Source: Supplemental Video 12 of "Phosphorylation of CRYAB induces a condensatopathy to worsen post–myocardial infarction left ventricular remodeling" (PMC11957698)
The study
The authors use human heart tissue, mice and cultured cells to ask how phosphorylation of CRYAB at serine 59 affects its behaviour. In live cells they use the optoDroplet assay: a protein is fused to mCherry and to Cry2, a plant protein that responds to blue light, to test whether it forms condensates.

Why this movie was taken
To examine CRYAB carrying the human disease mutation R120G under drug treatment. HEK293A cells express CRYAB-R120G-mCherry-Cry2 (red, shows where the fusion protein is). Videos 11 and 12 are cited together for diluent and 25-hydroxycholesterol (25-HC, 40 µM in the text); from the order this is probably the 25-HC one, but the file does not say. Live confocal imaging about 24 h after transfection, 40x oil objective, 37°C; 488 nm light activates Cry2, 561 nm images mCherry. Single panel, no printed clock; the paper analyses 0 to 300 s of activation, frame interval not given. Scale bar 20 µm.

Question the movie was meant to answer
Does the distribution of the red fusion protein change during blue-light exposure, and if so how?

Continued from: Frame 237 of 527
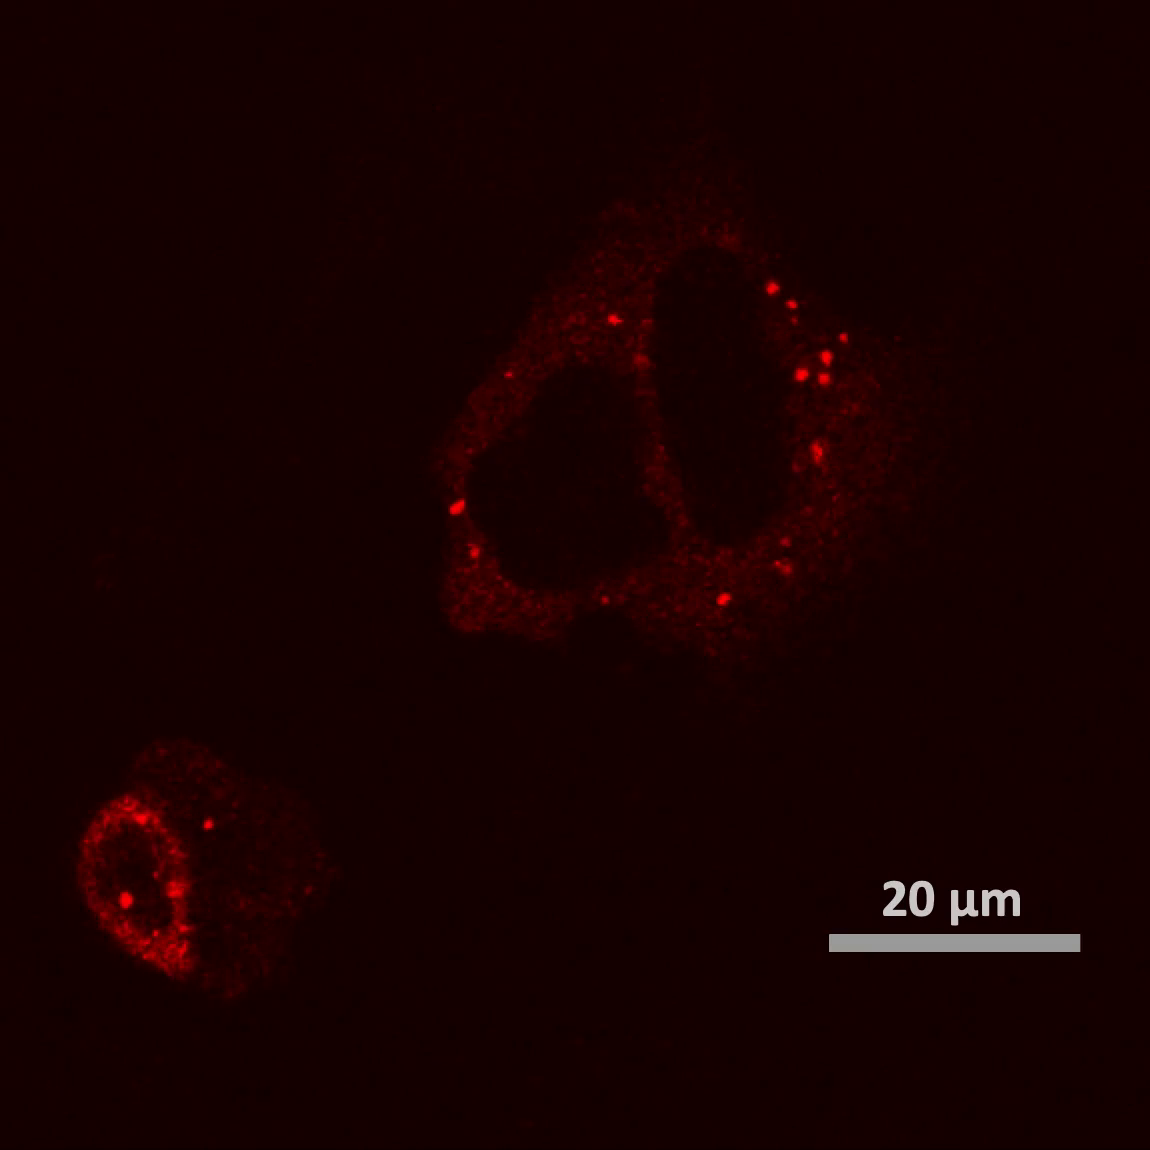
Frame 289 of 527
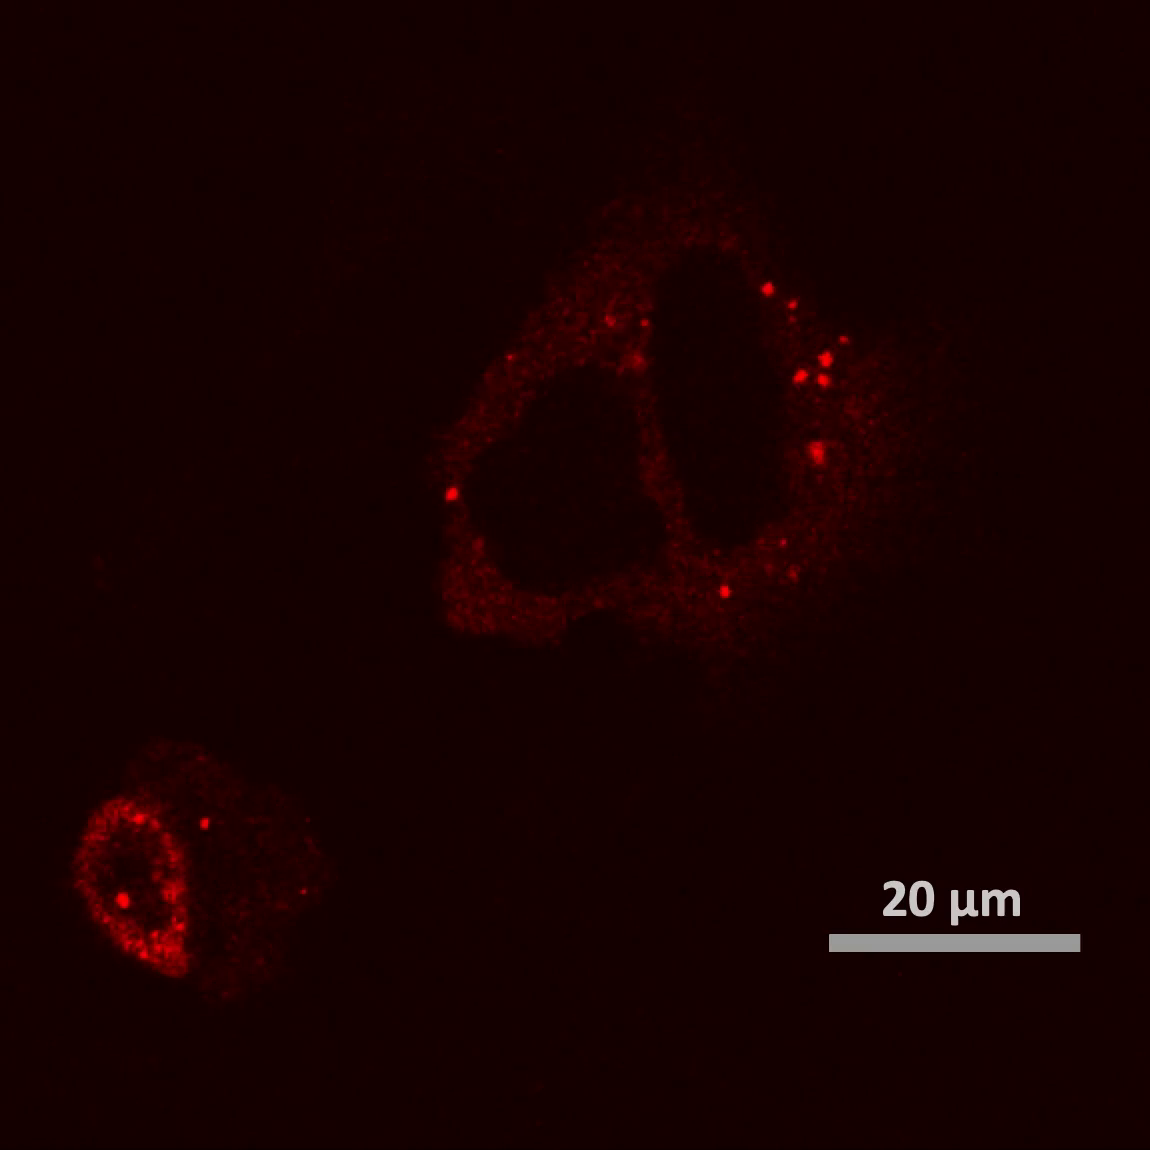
Past the midpoint of the movie, mutant CRYAB still does not condense: the count of clear puncta stays nearly level, while the cytoplasmic haze persists in all the cells.

The punctum above and between the two nuclei starts to dim late in the interval, and the small one near the outer edge fades almost to nothing. The haze around them does not brighten and their neighbours do not grow, so these assemblies are probably leaving the focal plane, though partial dissolution cannot be excluded.

A speck beside the elongated nucleus, about 2.5 µm from the dimming punctum, becomes about twice as distinct. It has been faintly visible since early in the movie, so it is a separate particle and not a late arrival; a focal shift that dims one and brightens the other would explain both, though slow recruitment is possible. The tiny speck in the dim neighbouring cell also persists. Two such specks do not amount to a condensation response.

The large edge punctum shifts about 1 µm along the cell margin, whereas the group of three stays put and unfused, so local cytoplasmic movement differs between regions.

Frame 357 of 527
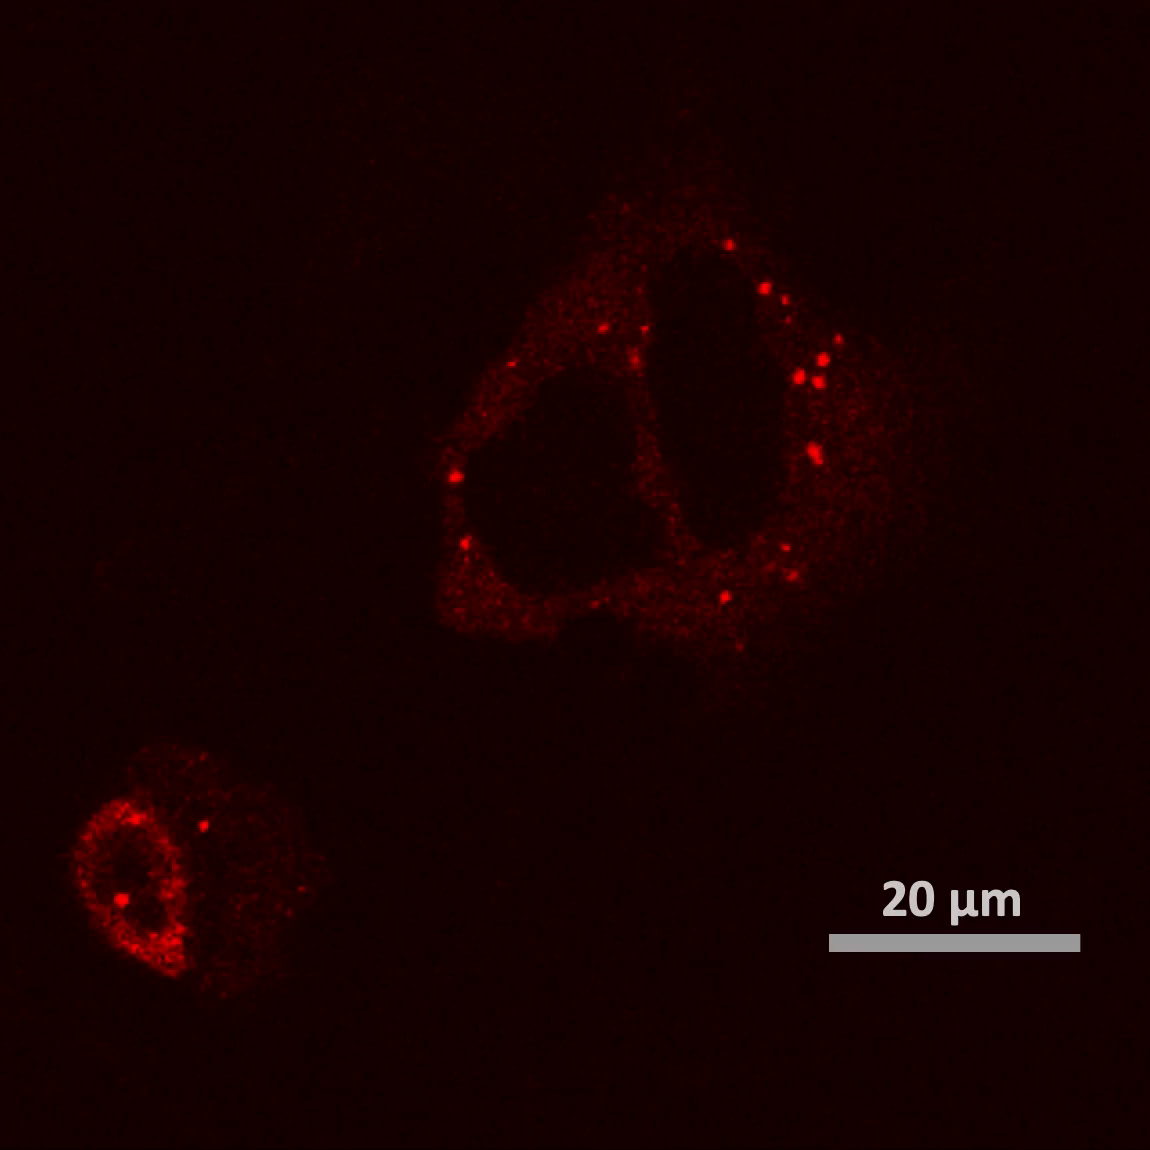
Mutant CRYAB stays mostly dispersed two thirds of the way through the movie. The cytoplasmic haze persists, the small cell barely changes, and the established assemblies do not clearly grow, so continued Cry2 activation is still not driving widespread condensation.

The small punctum near the outer edge returns to full brightness close to where it was, which strengthens the focal-movement explanation for it. The punctum above and between the nuclei keeps fading to less than half its earlier contrast and only begins to recover at the very end. The edge pair is now about 5.5 µm apart, because the larger member moves another 1.5 µm along the margin, most of it in a burst lasting roughly 10 s; such a step suggests transport or a pull by the cytoskeleton.

A punctum at the tip of the elongated nucleus flickers faintly before becoming distinct at the end. A faint punctum stood there in the first image and showed again briefly before the midpoint, so an older aggregate re-entering focus is likelier than a cluster newly built by Cry2. The speck beside this nucleus and the one in the dim neighbouring cell persist, and the group of three remains unfused, so any light-driven clustering is sparse.

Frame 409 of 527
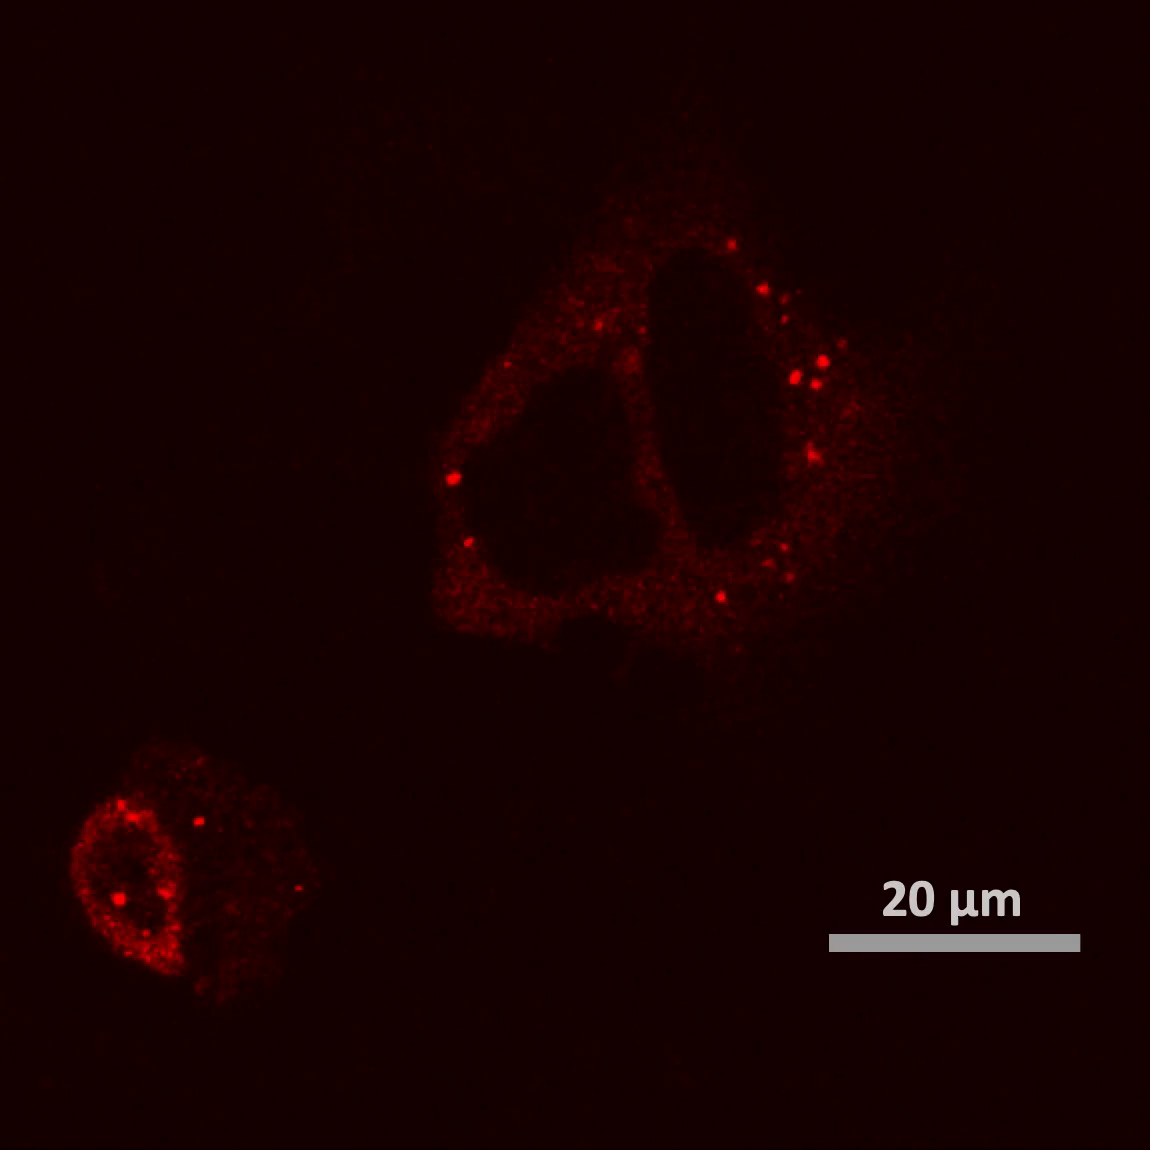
Mutant CRYAB still stays mostly dispersed more than three quarters of the way through the movie. The haze persists in all the cells and the older assemblies do not enlarge, so the fusion protein shows little net flow into them despite continued Cry2 activation.

The punctum at the tip of the elongated nucleus lasts through the interval, so it is a real particle rather than passing flicker, but it loses nearly half its contrast by the end. Two specks among the puncta below this nucleus become clearer, both varying in brightness, while the speck beside the nucleus weakens. Cry2 may be assembling a few small clusters, though particles shifting through focus remain an alternative, as all these specks had shown faintly before.

The punctum above and between the nuclei recovers and then dims again at the end, and the one beneath the group of three turns ragged. The three remain unfused, and the edge pair stops separating at about 5.5 µm, further evidence of local jostling without coalescence.

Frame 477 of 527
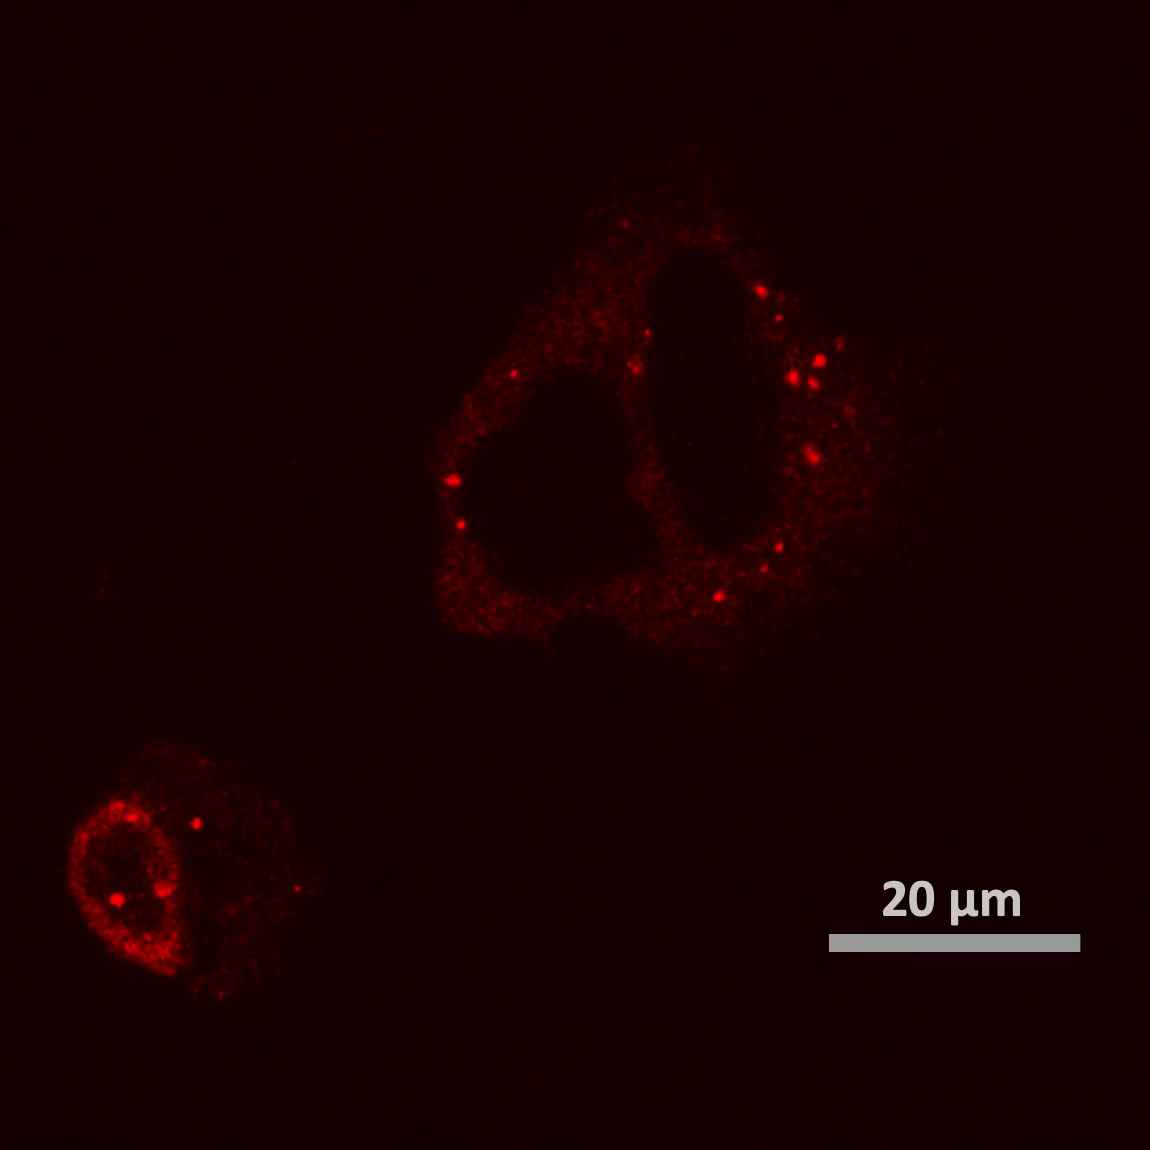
Mutant CRYAB remains mostly dispersed about nine tenths of the way through the movie, with no late wave of condensation. The haze persists in the larger cell or pair and in the small cell, so the fusion protein shows no clear net flow into assemblies.

Several assemblies leave view. The established punctum above and between the nuclei, which had come and gone, fades into the haze early and does not return; the one at the tip of the elongated nucleus fades as well, and the small puncta beside that nucleus lose a member. The haze around them does not brighten, and Cry2 clusters should last under continued light, so these particles probably left the focal plane, though disassembly is possible.

Others gain. Below the elongated nucleus, the member nearest it brightens from a faint speck to one of the clearer puncta while the outermost fades, and the speck above the rounder nucleus persists. The tiny speck in the dim neighbouring cell also holds. Local recruitment cannot be excluded, but gains and losses roughly offset, as focal drift would produce.

The small edge punctum moves gradually back toward its larger neighbour, from about 5.5 to 3.5 µm, so their separation was reversible. The group of three still does not fuse.

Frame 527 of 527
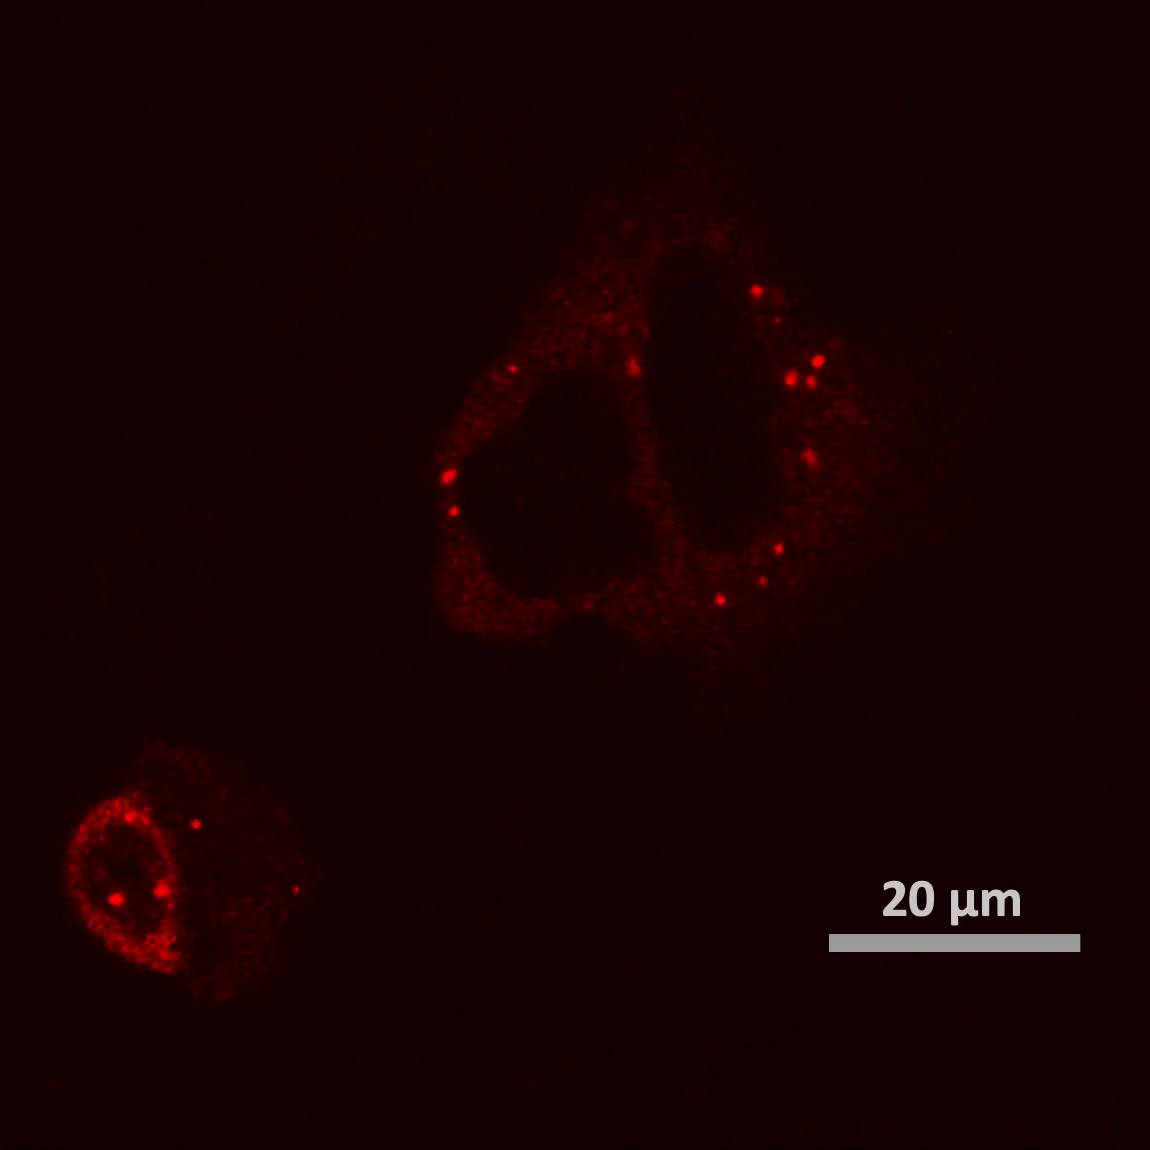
Mutant CRYAB ends the movie mostly dispersed in the cytoplasm with sparse assemblies, so Cry2 activation has not driven widespread condensation. The haze is only about a twentieth dimmer in the larger cell or pair, and fewer clear puncta remain in focus, which fits bleaching or focus drift better than recruitment.

Of the two specks between the nuclei, the upper one fades while the lower one sharpens into a compact punctum; the one above the rounder nucleus persists. Below the elongated nucleus, the nearest member stays bright and compact, while the middle one fades, then reappears up to about 1 µm away, probably after moving through focus. The edge pair closes from about 3.5 to just under 3 µm, and the group of three remains unfused, so proximity alone has not led to coalescence. The tiny speck in the dim neighbouring cell is still there, the one lasting newcomer of the movie.

If this is the 25-HC recording, the result fits drug-stabilised CRYAB staying dispersed. Low expression or weak Cry2 activation could look similar; a matched diluent control at equal expression is needed to separate these.

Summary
CRYAB is a small heat-shock protein that forms dynamic oligomers. From other work, R120G makes it prone to misfold and aggregate. Blue light makes Cry2 self-associate, adding links that could push the fusion protein into condensates. Times here assume 527 frames span 300 s; they hold about 73 distinct images, one every 4 s.

At frame 1, HEK293A cells hold most of the fusion protein as a cytoplasmic haze largely outside the nuclei, plus sparse puncta that are probably aggregates formed before imaging. By frame 115 (about 65 s) the puncta persist and the haze is level after a single small drop at the second image. At frames 237 and 409 (about 135 and 233 s), faint puncta brighten and dim; nearly all were already visible in the first images, so much of this is probably movement through focus. Between frames 409 and 477 one established punctum, above and between the nuclei, leaves view for good, while another below the elongated nucleus brightens. At frame 527 the haze is about a twentieth dimmer than at frame 3 in the larger cell or pair. The one lasting newcomer is a tiny speck in the dim cell next to the small bright one, on from about frame 180. The assemblies jostle locally, so the cytoplasm is active, but little protein moves into them overall.

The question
The distribution of the fusion protein changes little under blue light: it stays mostly dispersed, most puncta persist, and no wave of new condensates forms. Frames 3, 115, 237, 409 and 527 show this. In the larger cell or pair, roughly an eighth of the signal lies in and around bright puncta at the start and at the end. Droplets would have been recognised: in Supplemental Video 2 of the same paper, an initially smooth cell gains more than 60. Supplemental Video 11, probably the diluent partner, mainly shows one R120G cell already full of large perinuclear aggregates, about two fifths of its signal, and that fraction does not change either. So the two recordings differ in how aggregated the mutant is before the light, not in a visible light response. That fits 25-HC limiting aggregation, if this is the treated movie, but with so few cells, and expression and display not matched, the cause stays open. One focal plane cannot separate sparse new clusters from particles entering focus, and any response completed before frame 1 would be missed.

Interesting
First, three puncta beside the elongated nucleus stay roughly 1.5–3 µm apart, centre to centre, without fusing throughout, while the large edge punctum travels nearly 3 µm along the cell margin after allowing for cell drift, half of it in about 10 s. The trio may be tethered, and the edge punctum carried by cytoskeleton or flow. Two small particles near that edge do merge into one spot around frame 227, but overlap in depth could explain it. I am confident of the different motion, not its cause. Depolymerising microtubules or actin while tracking in 3D would test it; photobleaching would show whether the puncta exchange protein.

Second, one compact punctum stays within the nuclear outline of the small bright cell. It could be nuclear CRYAB: phosphorylated wild-type protein gathers in nuclear speckles, but R120G is reported to hamper this [cited in PMC3762725]. Cytoplasmic protein above or below the nucleus is therefore at least as likely. I am unsure; z-stacks with nuclear-envelope and speckle markers would decide.

Third, that small cell is much brighter yet gains no lasting new droplet, whereas its dim neighbour gains the one lasting speck. Expression alone may therefore not limit condensation, though rounding could also concentrate signal. Confidence is low with so few cells; measure droplet formation against calibrated concentration, with Cry2-alone and diluent controls.

